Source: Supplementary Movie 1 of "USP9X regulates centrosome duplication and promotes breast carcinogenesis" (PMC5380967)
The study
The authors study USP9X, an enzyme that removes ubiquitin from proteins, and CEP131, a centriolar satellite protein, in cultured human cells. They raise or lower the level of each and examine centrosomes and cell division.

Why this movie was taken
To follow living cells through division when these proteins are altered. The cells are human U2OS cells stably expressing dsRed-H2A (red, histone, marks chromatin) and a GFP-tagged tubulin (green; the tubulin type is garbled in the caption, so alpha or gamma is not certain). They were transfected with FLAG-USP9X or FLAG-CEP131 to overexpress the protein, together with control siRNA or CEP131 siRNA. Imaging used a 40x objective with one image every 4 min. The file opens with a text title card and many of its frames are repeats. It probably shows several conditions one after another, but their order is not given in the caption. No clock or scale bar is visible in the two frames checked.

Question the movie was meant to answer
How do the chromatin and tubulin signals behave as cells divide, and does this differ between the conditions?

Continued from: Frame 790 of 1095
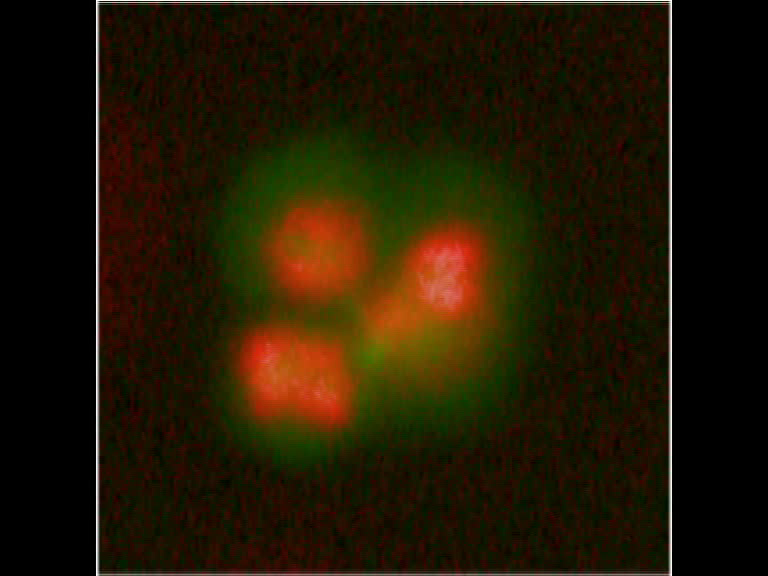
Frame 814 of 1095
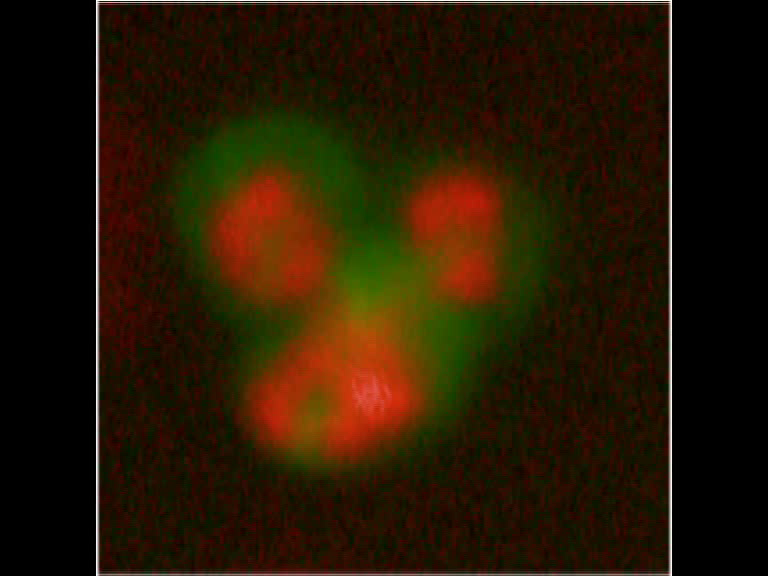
The CEP131-overexpressing cell is leaving mitosis as at least three bodies. Its chromatin sets broaden and mostly dim as nuclei reassemble, but their shapes remain abnormal. One nucleus is a broad, uneven oval, another has become notched into two lobes, and the third is ring-like, with tubulin signal in its hole. Telophase chromosomes often curve around a pole, so this tubulin may mark the centrosome region, or simply cytoplasm above or below.

The fourth, blurred chromatin set first lay beside the now two-lobed nucleus, then came to overlap the ring-like one as the bodies shifted. The earlier suggestion that it shared the former's body now looks less likely. A tubulin-rich lobe next to it bulged, then drew in alongside the ring-like nucleus. A furrow may have regressed, joining two chromatin sets in one daughter, or a separate body may have slid over its neighbour.

Tubulin still fills the junction between the bodies, probably as midzone remnants or shared cytoplasm, so separation remains unproven.

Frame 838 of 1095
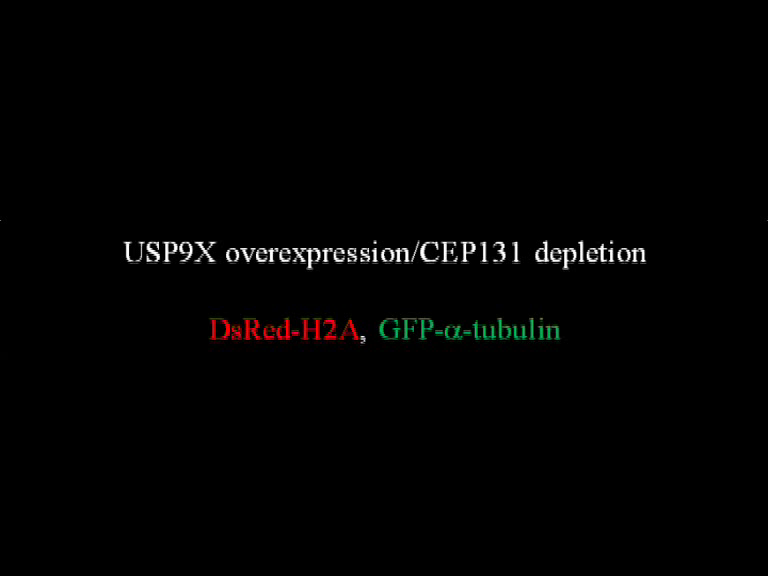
The CEP131-overexpressing cell ends its division with unequal, abnormally shaped nuclei, and the movie now turns to the combination that asks whether USP9X needs CEP131. As the daughters respread, their nuclei enlarged and dimmed. One is bean-shaped, another is a constricted or closely apposed pair, and the ring-like mass with its overlapping fourth set has opened into a bent, lobed chain with a smaller nucleus alongside. GFP-α-tubulin surrounds that chain without a clear boundary, favouring a multinucleate daughter, perhaps after furrow regression, but without a membrane marker separate cells remain possible.

If excess USP9X adds poles by stabilising CEP131, depleting CEP131 should restore a two-poled spindle; three poles would point to another USP9X target or incomplete depletion. Rescue would show that CEP131 is required, but not that USP9X deubiquitinates it: CEP131 loss could limit centriole duplication independently, and no depletion-only cell has been shown. No cell in this condition is visible yet.

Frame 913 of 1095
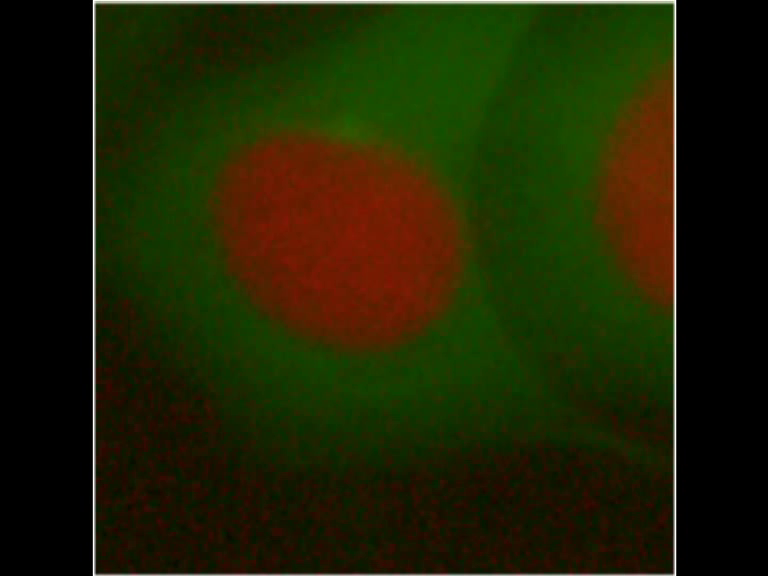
The cell with extra USP9X and depleted CEP131 also starts in interphase, so whether losing CEP131 prevents extra poles is still open. DsRed-H2A fills one smooth oval nucleus without condensed threads, and GFP-α-tubulin is largely kept out of it, so the envelope is probably intact. No lobing or micronucleus suggests an earlier faulty division. A second interphase cell abuts it, with a distinct boundary between them; whether the two are sisters is unknown.

A faint tubulin spot touches one edge of the nucleus, where a centrosome would be expected to anchor microtubules. One spot does not show that centrosome number is normal, since neighbouring centrosomes would merge at this resolution. Knockdown also acts with delay: depleting CEP131 blocks only later duplication and would not remove surplus centrioles already made. Pole number at mitotic entry will therefore depend partly on when CEP131 fell relative to this cell's last S phase.

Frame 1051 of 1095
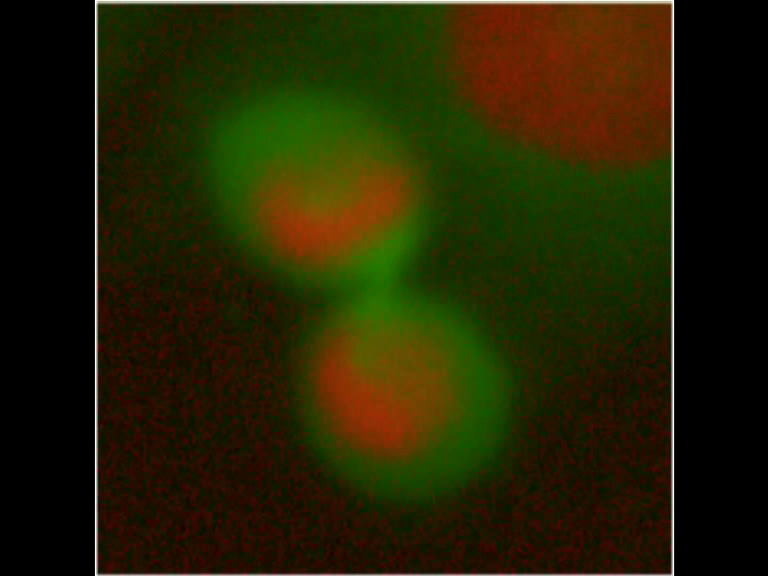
The cell with extra USP9X and depleted CEP131 has divided in two, resembling the control rather than the three-way divisions. Before the envelope broke down, tubulin gathered into two separated foci, one at the nuclear edge and one over the nucleus, just as in the control, so the two centrosomes had probably already parted. After the cell rounded, the foci looked close together among condensed chromosomes, perhaps because the young spindle was short or tilted, then lay at opposite ends of one spindle. Chromosomes gathered around its middle with no clear third focus or Y-shaped plate.

If successive distinct images are 4 min apart, anaphase began about 36 min after breakdown, nearer the control's 24 min than the 56 to 68 min of the multipolar cells. It produced two similar chromatin sets joined by a straight midzone bundle, without a visible laggard or bridge. That bundle has since narrowed, bent and dimmed as the furrow compacted it. Both sets are now broadening and dimming as nuclei re-form; the upper one curves around its polar side, as telophase chromatin often does. Abscission is not yet evident.

This fits excess USP9X needing CEP131 to add poles, probably by promoting centrosome duplication. One cell cannot establish rescue, however: it may never have had extra centrosomes, or they may have clustered into two poles.

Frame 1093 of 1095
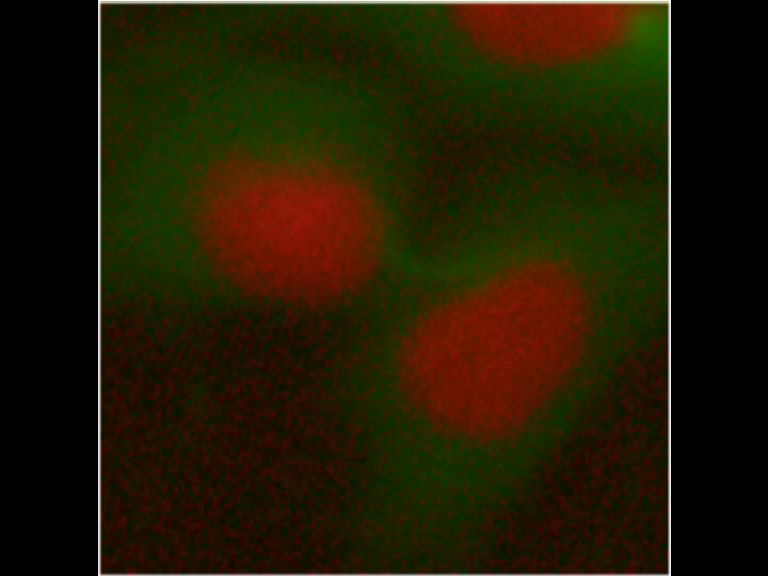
The two daughters have returned to interphase, probably G1, each with one smooth oval nucleus, completing a division much like the control's and unlike the CEP131-overexpressing cell's, whose nuclei were lobed and may have shared a daughter. They recovered out of step: the lower daughter flattened and its nucleus lost its indentation while the upper was still round with curved chromatin. Since sisters leave mitosis together, this lag probably reflects differences in re-adhesion rather than in Cdk1 inactivation. No micronucleus is visible, although blur could hide one and nuclear area does not measure DNA content.

The thick tubulin neck thinned to a faint, curved thread between the daughters, as expected of midzone microtubules compacted into an intercellular bridge. Abscission therefore may still be incomplete; in other work, ESCRT-III cuts such bridges well after furrowing.

Across these single examples, extra USP9X or CEP131 accompanied multipolar division, while CEP131 depletion accompanied two poles despite extra USP9X. That pattern supports USP9X acting through CEP131, but deubiquitination, centrosome number and frequency need other assays.

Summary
A dividing U2OS cell sorts its chromosomes according to how many poles its spindle has. Each distinct image fills about eight file frames; durations below assume successive images are 4 min apart, with no images dropped during mitosis. The control cell went from interphase (frame 151) through a two-poled spindle, began anaphase about 24 min after the nuclear envelope broke down, and had two similar daughters by frame 289. The USP9X-overexpressing cell, in interphase at 379, held a Y-shaped chromosome plate among three tubulin foci at 475 and reached anaphase only after about 68 min. By 565 it had become three unequal bodies with misshapen nuclei. The CEP131-overexpressing cell entered mitosis with several foci (661), began anaphase after about 56 min (around 773–779), and had three and probably four chromatin masses in apparently three bodies at 790. It ended with unequal, lobed nuclei just before 838. The cell with extra USP9X and depleted CEP131, in interphase at 913, began anaphase after about 36 min and had divided in two by 1051. At 1093 its daughters had smooth oval nuclei and a thin tubulin thread between them. Probably USP9X preserves CEP131, which promotes centrosome duplication; the movie shows spindle outcomes, not those molecular steps. In other work excess CEP131 stabilised Plk4 and gave U2OS cells one or two extra centrosomes (PMC6662699).

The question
The movie answers partly. Chromatin and tubulin behaviour clearly differs among the four cells shown. The control (151–298) and the cell with extra USP9X plus depleted CEP131 (913–1093) separated two tubulin foci before the envelope broke down, built two-poled spindles and separated two similar chromatin sets. Extra USP9X (379–569) or extra CEP131 (646–835) accompanied multipolar spindles, late anaphase, unequal segregation and abnormal nuclei. That pattern fits USP9X acting through CEP131. It does not prove it: each condition shows one selected dividing cell from an unstable line, protein levels are not shown, and no depletion-only cell appears. Alpha-tubulin cannot separate surplus centrosomes from fragmented poles, and deubiquitination is not visible.

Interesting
First, the USP9X cell's third pole emerged when one broad tubulin mass split in two (by 475). Two neighbouring centrosomes may have separated, or one pole fragmented. I am confident of the split but not the cause. Imaging centrin and pericentrin through mitosis would tell: about two centrioles per pole favours overduplication, while poles with one or none favour premature centriole separation or fragmentation.

Second, chromatin sets in the CEP131 cell came to overlap late in division (790–835), suggesting that a furrow regressed and left a multinucleate daughter. That could seed further centrosome gain. Confidence is low, since overlap in depth looks similar, although excess CEP131 did produce multinucleated U2OS cells in other work (PMC6662699). A membrane marker, z-stacks and longer tracking would test it.

Third, both multipolar cells waited two to three times as long as the control before anaphase, while the cell with depleted CEP131 waited only somewhat longer. Extra poles probably slow complete kinetochore attachment and keep the checkpoint active; multipolar RPE1 cells are reported to take twice as long (cited in PMC2719800). Extra USP9X could also strengthen the checkpoint directly (PMC5917450). Confidence is moderate in the difference between these cells and low in the cause. Timing many cells sorted by pole number, with partial Mps1 inhibition and catalytically dead USP9X, would separate the two.

